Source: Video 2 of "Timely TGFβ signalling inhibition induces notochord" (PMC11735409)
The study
The authors map progenitor cells in the trunk of chick embryos, then grow human embryonic stem cells on circular laminin micropatterns and in 3D to test how signalling pathways control trunk cell types. They call the micropatterned colonies posterior neuruloids.

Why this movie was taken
It is part of the basic description of the posterior neuruloid. One colony is filmed live in bright field at day 3 of the protocol; there is no fluorescent marker. The standard protocol uses medium with CHIR99021 (WNT agonist), FGF2, and the NODAL and BMP inhibitors SB431542 and LDN193189. The study uses H9 and MasterShef4 cells; which line is shown, and the colony diameter, are not stated. Single panel, 32 frames. The red clock at top left runs from 00:00 to 13:27, apparently hours:minutes (unit not printed), so about 26 min per frame. The red outline is an overlay that the paper does not explain; it is in the same place in the first and last frames. Scale bar 50 µm.

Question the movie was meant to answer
Does the shape of the colony change during day 3, and if so where, in which direction and how fast?

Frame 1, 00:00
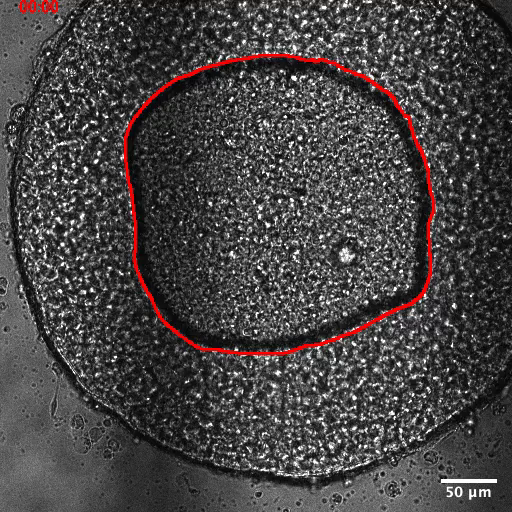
The system is a colony of human embryonic stem cells that attach to a laminin disc and stop at its edge, so they must build pattern and shape within a fixed footprint. CHIR99021 activates WNT signalling and FGF2 drives FGF signalling, while SB431542 and LDN193189 block NODAL and BMP. In other work, three days of WNT plus FGF turns such cells into neuromesodermal progenitors (TBXT and SOX2 together), which can produce spinal neural tissue and paraxial mesoderm (PMC4144800); blocking BMP and NODAL favours neural fates. Without a marker, this movie cannot assign those fates, but it can test whether the tissue reshapes itself.

The colony already has two territories: a finely granular centre, roughly 265 to 270 µm across, and a coarser surrounding ring. By its curvature the whole colony is about 480 µm wide. A continuous dark rim just inside the outline suggests that tissue height changes steeply there. Bright field does not say which side is higher, but a fixed posterior neuruloid from the same study (Supplementary Video 1) has a thin SOX2-positive floor under an open centre, ringed by thick tissue with TBXT strongest at its outer edge near the base. The centre here is therefore probably a thin floor and the rim the inner wall of the ring. The outer edge is smooth, with scattered cells and one narrow strip of thin tissue beyond it, so the cells largely respect the pattern. The outline fits the inner boundary now, so it can serve as a starting reference.

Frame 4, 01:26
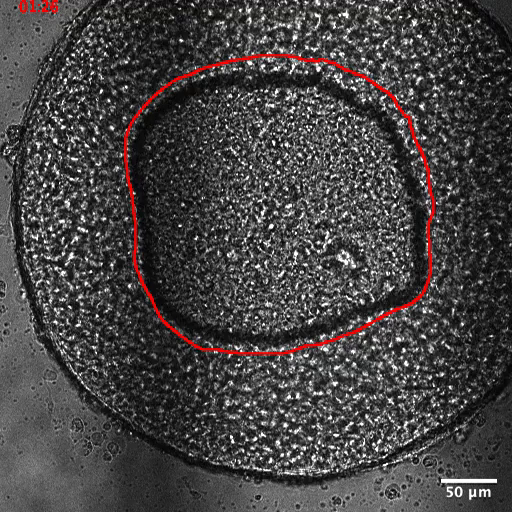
The colony has begun to reshape: the boundary between its two territories is closing inward, so the ring gains ground as the centre narrows. The dark rim has pulled away from the starting outline almost everywhere, over successive frames rather than in one jump. Closure is uneven. One broad arc, on the side away from the bright clump in the centre, advances about 12 to 13 µm in 86 min relative to debris on the dish (roughly 9 µm/h), while most of the rest moves 3 to 9 µm and the corner nearest the clump least. The clump barely moves. The colony's visible outer edge also creeps inward, but by only 1 to 4 µm, so neither drift nor uniform shrinkage of the whole colony explains the closure; the edge beyond the fast arc lies mostly outside the view.

Coarse tissue resembling the ring now fills the vacated strip. Ring cells may be moving or folding over the centre, or the central cells may be contracting and drawing the boundary in; single cells cannot be followed well enough to decide. Because the rim probably marks a slope, a height or focus change could also shift it somewhat.

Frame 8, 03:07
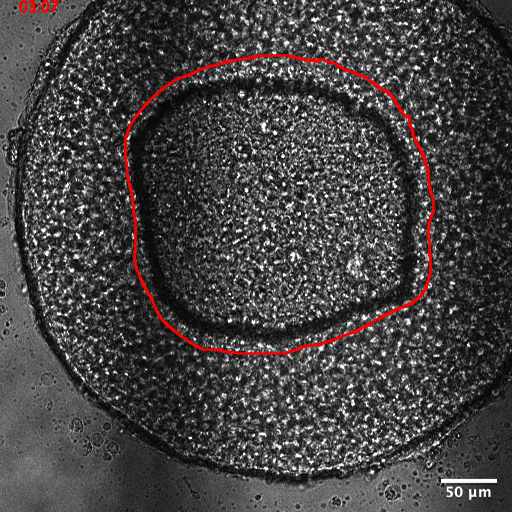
The colony keeps closing its inner boundary at a lower overall speed, and the lead changes sides. The rim moves about 2 to 7 µm inward along most of its length in 101 min, averaging 4 µm (roughly 2.5 µm/h). The arc that led earlier drops to about 3 µm/h and one rounded corner hardly moves, but the lower part of the boundary on the clump's side, which had lagged, now advances about 10 µm (6 µm/h). A lead that passes from one arc to another fits tension or tissue flow shared around the ring, working against uneven resistance, better than one group of cells that keeps advancing.

The outer margin retracts by about 1 to 4 µm while debris on the dish stays put. A small part of the inward movement may therefore be contraction of the whole colony. Actomyosin tension could probably produce both movements, but it is not visible here.

The bright clump moves about 10 µm toward the nearby boundary as that boundary approaches, then becomes more diffuse. Uniform shrinkage of the centre would carry it inward, so this argues against that, unless the clump is loose cells or debris on the surface.

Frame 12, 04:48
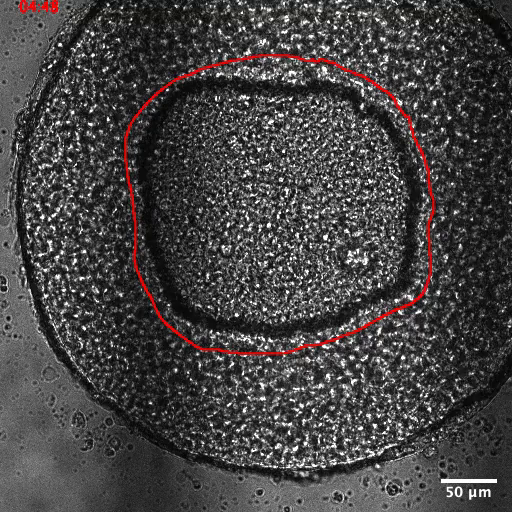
The colony has almost paused: the centre's area hardly changes from about 03:36 to 04:48, and over the whole 101 min the boundary advances only about 1 µm on average. Local changes nearly cancel. The edge opposite the clump's corner moves in by about 5 to 7 µm and the upper part of the neighbouring flank by a similar amount, while the corner nearest the clump draws in by about 3 to 5 µm. The shoulders beside the flattened edge and part of the lower side hold or slip outward by 1 to 3 µm. Debris on the dish shifts by about 4 µm, so displacements were judged against it, and differences of 1 to 2 µm cannot be trusted.

A tensed boundary would pull in its strongly curved corners first, and the one nearest the clump does yield. Yet the opposite edge goes straight, even slightly dented, and leaves sharp shoulders at its ends, so tension alone does not describe the change; local differences in tissue stiffness or attachment probably matter too.

The outer margin stays within about 2 µm along most of its length, so it nearly pauses as well. That both edges stop together suggests that the process driving them slackens for a while, although the movie does not show what it is.

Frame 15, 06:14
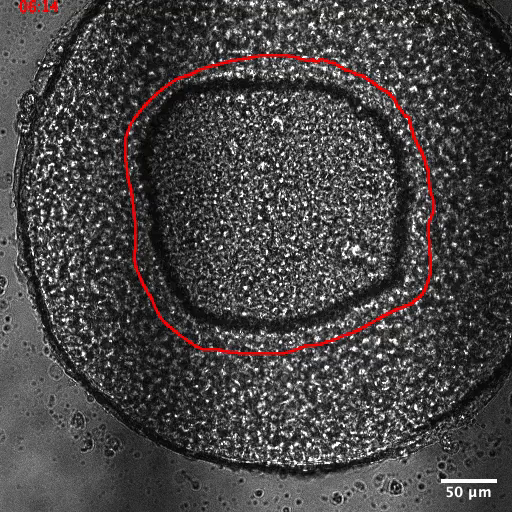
The colony resumes uneven closure, and the leading side has changed. The side of the inner boundary nearest the bright clump, which had stalled, moves inward by about 7 to 9 µm in 86 min (roughly 5 to 6 µm/h), while debris on the dish shifts by less than 1 µm. The opposite side gains about 4 to 6 µm. Different arcs therefore take turns, as if tension or tissue flow is shared around the ring but local resistance gives way at different times; that mechanism remains a guess.

The flattened edge does not advance: it bows back outward by about 2 to 4 µm into a shallow arch, so closure can reverse locally. The corner below the clump stays angular although it moves in, so tension that rounds the boundary is not enough to explain its shape.

The clump now moves about 7 to 8 µm, partly inward, as its boundary advances. This weakens my earlier argument against central shrinkage, although the clump could be loose surface material. The outer margin draws in too, by about 2 to 5 µm along the lower side and parts of both flanks, so contraction of the whole colony contributes to closure in this interval, most clearly on the lower side, where both edges move by similar amounts.

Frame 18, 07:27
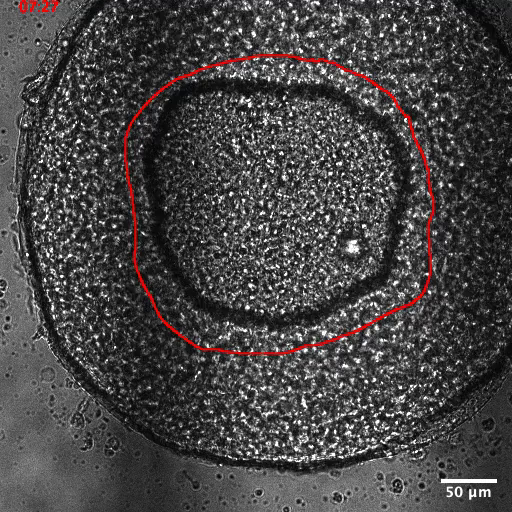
The colony keeps closing its centre, and the closure is now strongest at the two lower corners. The corner below the bright clump, which had stayed angular, draws in by about 6 to 8 µm in 73 min (roughly 5 to 7 µm/h) and becomes blunter. The corner diagonally below, at the other end of the lower side, gains about 6 to 9 µm, whereas the side between them gains only 2 to 4 µm and the far flattened edge 3 to 6 µm. Upper parts of the boundary on the clump's side hold still, while debris on the dish moves by less than 1 µm.

Delayed yielding of sharp corners again fits boundary tension working against uneven resistance, though tissue flow or local folding could also do this.

The dark outer margin retracts by about 2 to 5 µm on the flank away from the clump and along the lower side. Outside it remains a thin fringe of elongated cells or processes, so the thick tissue is probably drawing back from the border while some cells stay attached to laminin. The clump becomes compact and wanders back and forth with little net movement; it is probably loose surface material, so its position says little about movement of the tissue below.

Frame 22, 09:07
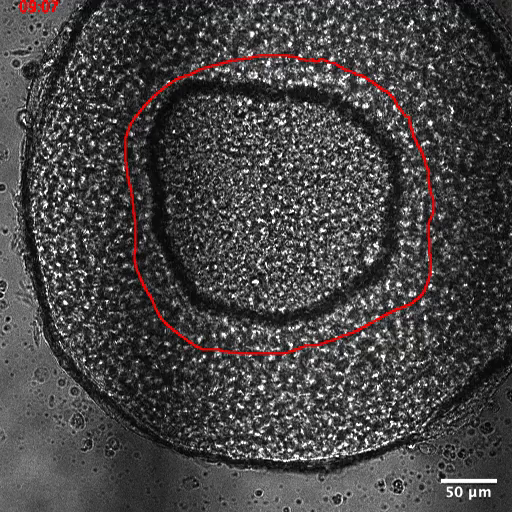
The colony keeps closing its centre at a moderate pace, and the lead passes to the upper part of the boundary on the clump's side, which had stalled. That arc moves inward by about 6 to 8 µm in 100 min (roughly 4 to 5 µm/h), mostly gradually, while debris on the dish stays put. The adjoining top edge and the lower side gain about 3 to 4 µm; the side opposite the clump gains only 1 to 4 µm. The centre is now about 215 µm across, down from about 265, and rather rounder except for one persistent corner at the far end of the top edge.

Another turn of a lagging arc again fits shared tension or tissue flow against uneven resistance, with the stubborn corner probably held by stiffer or better-attached tissue.

The clump moves about 15 µm outward, against the advancing boundary, then fades beside it. That supports loose material, although cells being covered or rejoining the tissue are possible. The outer margin barely changes except for 3 to 4 µm at the lower flank on the clump's side, where a broad skirt of thin, textured tissue lies outside the thick edge. Closure is therefore mainly internal in this interval.

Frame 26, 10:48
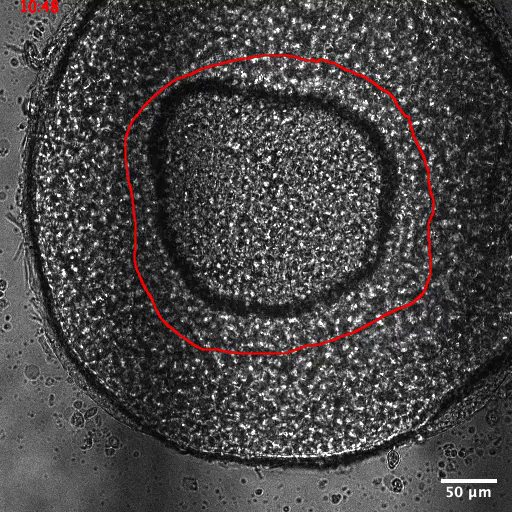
The colony is tightening at its inner boundary and, on one flank, at its outer margin. The inner boundary moves inward by about 3 to 7 µm along most of its length in 101 min (roughly 2 to 4 µm/h), slightly more beside the clump, and the centre is now about 205 µm across. The corner at the far end of the top edge still holds and looks sharper as its neighbours advance, which supports local anchorage or stiffness there.

The outer margin retracts about 3 to 6 µm on the flank away from the clump while debris stays put, leaving a fringe of thin, spiky processes, probably cells or retraction fibres still attached to laminin. On the lower flank nearest the clump the thick edge hardly moves now, with a skirt of thin tissue still outside it. On the retracting flank both edges move together, so contraction of the thick tissue contributes to closure there; actomyosin tension is a plausible cause.

Beside the clump, the rim blurs, then reforms farther inward, over the clump's former position. The clump is no longer distinguishable: tissue may have covered or absorbed it, or it may have dispersed.

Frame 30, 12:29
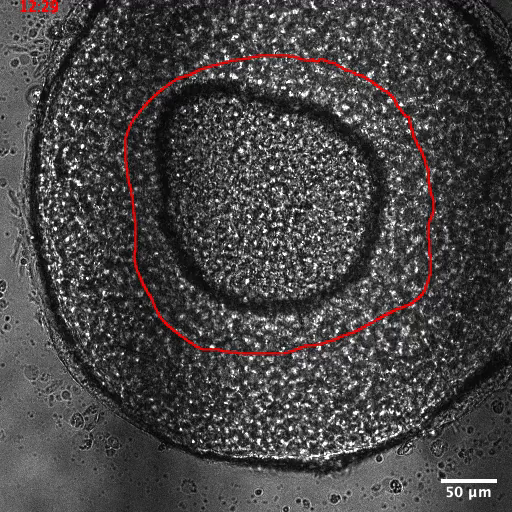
The colony is still narrowing its centre, now about 195 µm across, mainly from the clump's former side. That boundary moves inward by about 8 to 12 µm in 101 min (roughly 5 to 7 µm/h), and its upper shoulder flattens, gaining as much as 13 µm. The lower side gains only 1 to 4 µm.

The opposite flank behaves differently. Its inner boundary moves about 3 to 6 µm and its outer margin about 2 to 5 µm toward the centre, so the ring nearly keeps its width there and the tissue probably shifts as a block, leaving thin processes on the laminin. Meanwhile the lower outer margin on the clump's side stays in place to within about 2 µm, while its indentation smooths out. Thick tissue therefore draws back on one flank and not on the other, which uniform whole-colony contraction would not produce; uneven adhesion under shared tension probably fits better.

The stubborn corner moves only slightly with its flank and stays pointed, giving the centre an egg-like shape, which again argues against line tension acting alone.

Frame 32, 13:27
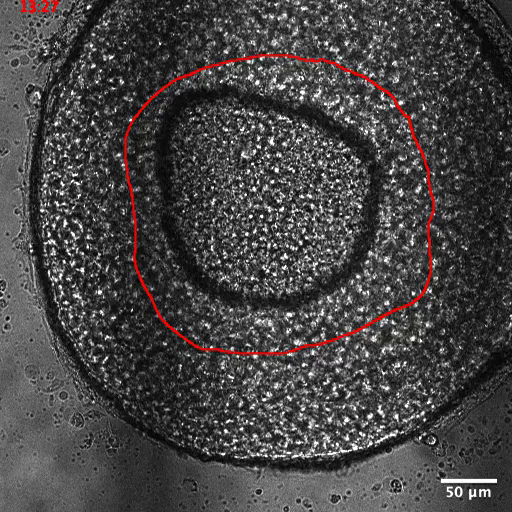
The colony is still closing its centre, and the boundary on the clump's former side now forms a new corner. The upper shoulder keeps flattening while the side below it moves in by about 4 to 5 µm in 58 min, so the two meet at an angle where there was a smooth curve. Tension along a uniform boundary should erase corners, so separate segments are probably advancing past an anchored point, by local tissue flow or folding. The lower side gains about 5 µm and the top about 4 µm, the opposite flank almost nothing. The outer margin shifts by no more than about 2 to 3 µm.

Over the movie the centre narrows from about 265 to 190 µm, losing roughly half its area. The boundary moves inward about 15 to 60 µm, averaging 37 µm (1 to 4.5 µm/h), most at the lower corner on the clump's side and least at the stubborn corner opposite. The visible outer margin retracts less, by about 5 to 18 µm. The change in shape is therefore mainly internal and lopsided, with a contribution from contraction of the thick tissue; its cause and the cell fates remain unresolved.

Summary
The colony is a sheet of human stem cells on a laminin disc, cultured under WNT and FGF activation with NODAL and BMP blocked. It has a fine-grained centre and a coarser ring, separated by a dark rim that probably marks a slope. A fixed colony of the same type (Supplementary Video 1) has a thin floor ringed by thick tissue, so the rim is probably the ring's inner wall. The rim moves inward, but not steadily: about 5 µm/h on average until 01:26, with one arc reaching 9 µm/h; about 2.5 µm/h until 03:36; almost nothing until 04:48; then about 2.5 µm/h, rising to about 3 µm/h after 10:48. Different arcs take turns: the clump's side at 03:07 and 06:14, the lower corners at 07:27, and the clump's side again from 09:07. By 13:27 the centre has narrowed from about 265 to 190 µm and become egg-shaped.

The dark outer margin also retracts, by about 5–18 µm in small steps, leaving thin cells or processes outside it in places. The ring therefore widens while the thick tissue contracts. Actomyosin tension, tissue flow or folding could drive this; none can be seen directly, and neither can cell fates.

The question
Yes, the colony changes shape. Its inner boundary moves inward on all sides, unevenly. From 00:00 to 13:27 it travels about 60 µm at the lower corner on the clump's side, but only about 15–20 µm at the stubborn opposite corner. That is roughly 1–4.5 µm/h, averaging just under 3, and the centre loses nearly half its area. The outer margin retracts more slowly, about 1 µm/h. The 00:00, 03:07, 07:27, 10:48 and 13:27 frames show this against the outline.

The movie answers the question clearly for this colony's visible plan-view outlines, but only partly for three-dimensional shape: height is not measured, and part of the outer margin lies outside the view.

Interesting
1. The inner boundary keeps or makes corners as it closes: one persists from 07:27 and another forms by 13:27. Uniform line tension should round them, so anchorage or stiffness may vary locally. The shape change is certain; this cause is a guess. Laser cuts along the rim, with myosin and adhesion imaging, could test it.

2. The thick outer margin withdraws and leaves spiky processes, clearest at 10:48 on the flank opposite the clump, and a skirt of thin tissue on the clump's lower flank. Tension may be pulling tissue back from the laminin border and contributing to inner closure, most plausibly where both edges move together. Retraction is fairly certain; its contribution is not. Blocking myosin, or changing laminin density, while tracking both edges would test it.

3. The ring may be folding over the centre. The central tissue stays finer-grained than the ring throughout, so it is probably being covered or narrowed rather than turning into ring-like tissue. In micropatterned human stem-cell colonies under another protocol, a peripheral fold grows toward the centre, with TBXT outside and SOX2 inside, and fails to form in cells with defective actomyosin contractility (PMC7927627). Folding is plausible here but not shown. Timed three-dimensional imaging with membrane and nuclear labels would separate folding from central contraction.

